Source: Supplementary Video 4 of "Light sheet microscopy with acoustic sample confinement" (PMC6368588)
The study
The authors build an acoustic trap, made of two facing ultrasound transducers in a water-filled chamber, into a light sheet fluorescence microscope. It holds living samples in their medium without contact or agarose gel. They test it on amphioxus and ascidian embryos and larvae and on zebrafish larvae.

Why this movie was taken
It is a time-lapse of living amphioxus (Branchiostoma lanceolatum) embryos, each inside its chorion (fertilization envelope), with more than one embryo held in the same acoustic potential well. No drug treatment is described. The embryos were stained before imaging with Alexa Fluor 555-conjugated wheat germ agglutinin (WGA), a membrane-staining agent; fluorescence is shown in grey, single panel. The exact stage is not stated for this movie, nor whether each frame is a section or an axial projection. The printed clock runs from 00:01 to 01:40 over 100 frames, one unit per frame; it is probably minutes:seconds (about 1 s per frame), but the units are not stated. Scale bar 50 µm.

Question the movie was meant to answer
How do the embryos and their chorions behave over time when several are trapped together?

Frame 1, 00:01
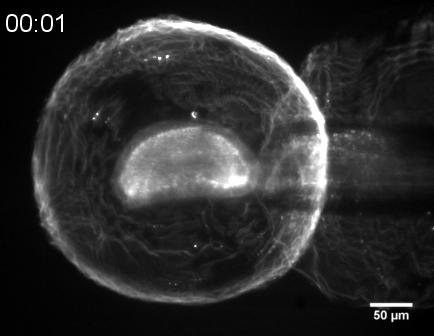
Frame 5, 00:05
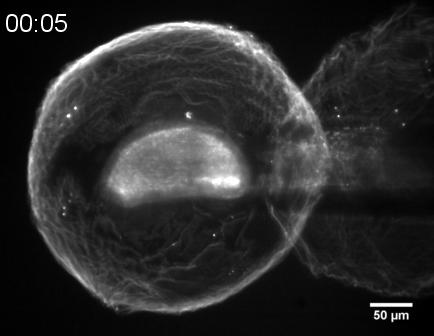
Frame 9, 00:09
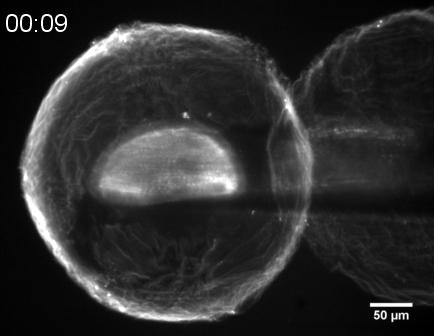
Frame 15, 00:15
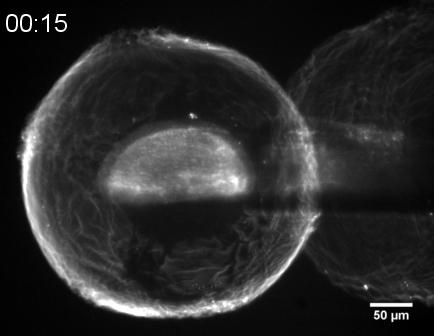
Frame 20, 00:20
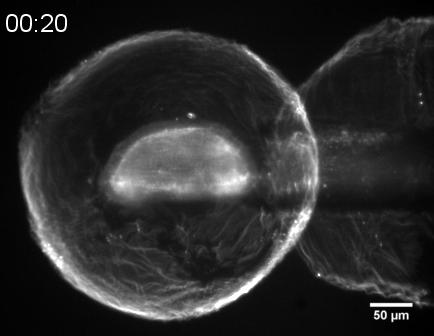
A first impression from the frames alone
Two trapped chorions counter-rotate one for one and stay in register for more than two turns. Seen: the embryo's chorion repeats its specks and folds at 00:01, 00:40 and 01:19. The neighbour returns to matching patterns at the same intervals; a bright speck on its lower margin and its crumpled lower edge recur near 00:20–00:25, 01:00–01:03 and 01:40. Any slip seems to be within about one frame. Inference: two independently driven shells would have to match speed closely to stay in phase, so creased walls meshing like rough gears is the simpler reading. It remains unclear which shell drives the other. A common streaming field acting on similar shells is the main alternative.

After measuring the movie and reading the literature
Two touching embryo shells turn in step
In one film, two touching amphioxus egg shells held in a sound trap took nearly the same, changing time per turn for over two turns, but about differently tilted axes, so they do not behave like two simple meshing gears and why they match is untested.

Amphioxus embryos normally turn inside their envelope by beating cilia. In this acoustic trap the embryo stays put and the envelope turns, as the authors report. Their one sentence on this movie is that chorions sharing a well spun in different directions. Are two touching shells coupled? There is one turning pair, no replicate, and no film of separated, unequal or empty shells, so the cause cannot be tested here.

What is seen is matched turn times. The left pattern recurs after about 38 and 78 frames and the right after about 37 and 77. The time for a turn shortens to about 35 frames and then lengthens to 41-43 in both shells (r = 0.94; 0.89 and 0.82 with other averages). With only one slow wave this is suggestive, and no valid significance test was made. Doubled specks on the right shell spread further apart when it moves faster (r = 0.87, seven hand-picked cases), which argues against uneven camera timing if the doubling comes from the swept exposure.

Several measurements go against exact 1:1 locking. Slip is negligible early, but later the right shell finishes about 1.3 frames sooner per turn. Speck fits give right-to-left speed ratios of 1.61, 0.82 and 1.23 in three windows. Direct frame-by-frame comparison was weak (r = 0.61) or failed.

Nor are these parallel gears. The left axis lies within 4-8 degrees of the line of sight in three of three windows; the right axis is about 70 degrees away in three of three. Limiting its tilt to 20 degrees, tested in two windows, raises the residual from 1.3 to 10-14 pixels. Its in-plane component is opposite to the left's, so facing walls move the same way on screen. By inference, a passively rubbed ball at this spacing would tilt by about 30 degrees, so the neighbour probably has its own drive or constraint.

Friction or thin-film coupling with slip is my leading reading, at about even odds. A common time-varying flow or trap force, or two similar embryos matched by chance, remain. Who leads is unresolved. In Video 2 the other touching pair does not make a turn.

I found no matched rate or slip in the source text, Figs 1-2, the Supplementary Information to Note 6 or the review file. The nearest other paper opened has artificial rotors that slow each other but stay asynchronous. What is new is modest: co-varying turn times in one pair of living envelopes with non-parallel axes.

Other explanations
1. Common cause varying in time (streaming, trap power, temperature), no contact needed: about 25%. FOR: gives shared drift without gearing or matched axes. AGAINST: the paper says its geometry and large chamber minimise streaming at the trap site; not measured here.
2. Independent ciliary drives matched by chance: about 15%. FOR: slip, different axes and unsteady ratios fit naturally; one slow wave is little evidence. AGAINST: shared drift, r = 0.82-0.94.
3. Creased walls meshing like gear teeth, 1:1 (first reader): about 4%. AGAINST: axes not parallel, about 1.3 frames slip per turn late on, unsteady ratios; creases were not seen engaging.
4. Uneven frame timing: about 3%. AGAINST: doublet spacing follows speed (r = 0.87, n = 7), though this assumes a fixed sweep time. It would not explain equal mean turn times.

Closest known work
Nearest opened: PMC6368588 (source): same movie, chorions rotating and spinning in different directions; does not, in what I read, report matched turn times, shared drift, slip or axis tilt. PMC10336088 (opened, passages): optically driven micro-rotors slow by up to 35% near contact but stay asynchronous; same is neighbour-dependent spin, different is artificial rotors with no matched period. Abstract only: PMC10892619 (micro-gear train transmits rotation by contact; made teeth, one driver) and PMC4814581 (acoustic microstreaming rotates organisms; needs trapped bubbles). Spinning algae pairs and starfish-embryo crystals are leads from memory; searches did not return those papers. What is left as new: matched, co-varying turn times of two living embryos' envelopes about non-parallel axes, in 1 pair.

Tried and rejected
Right rim circle fits (radius SD 9 px) were too unstable to test unequal shell size. Rigid in-plane registration of the right shell was unreliable (corr 0.43, sign flips) and failed with a fixed centre (0.14-0.16, about the same as the wrong sign); its lag results are discarded. The tilted axis is the likely reason. The same tracker failed on Video 3 (near 0 deg/frame although its pattern recurs at 72 frames), so no single-shell control for speed variation exists. Left speed is only partly repeatable with angle (turn 1 vs 2 r = 0.45). Turn times near the end of the file are edge effects; the 56-frame figure leaves them out, the 64- and 26-frame ones trim most. The sign of the right axis's in-plane part is unknown (front/back mirror ambiguity). One search was refused at the limit.

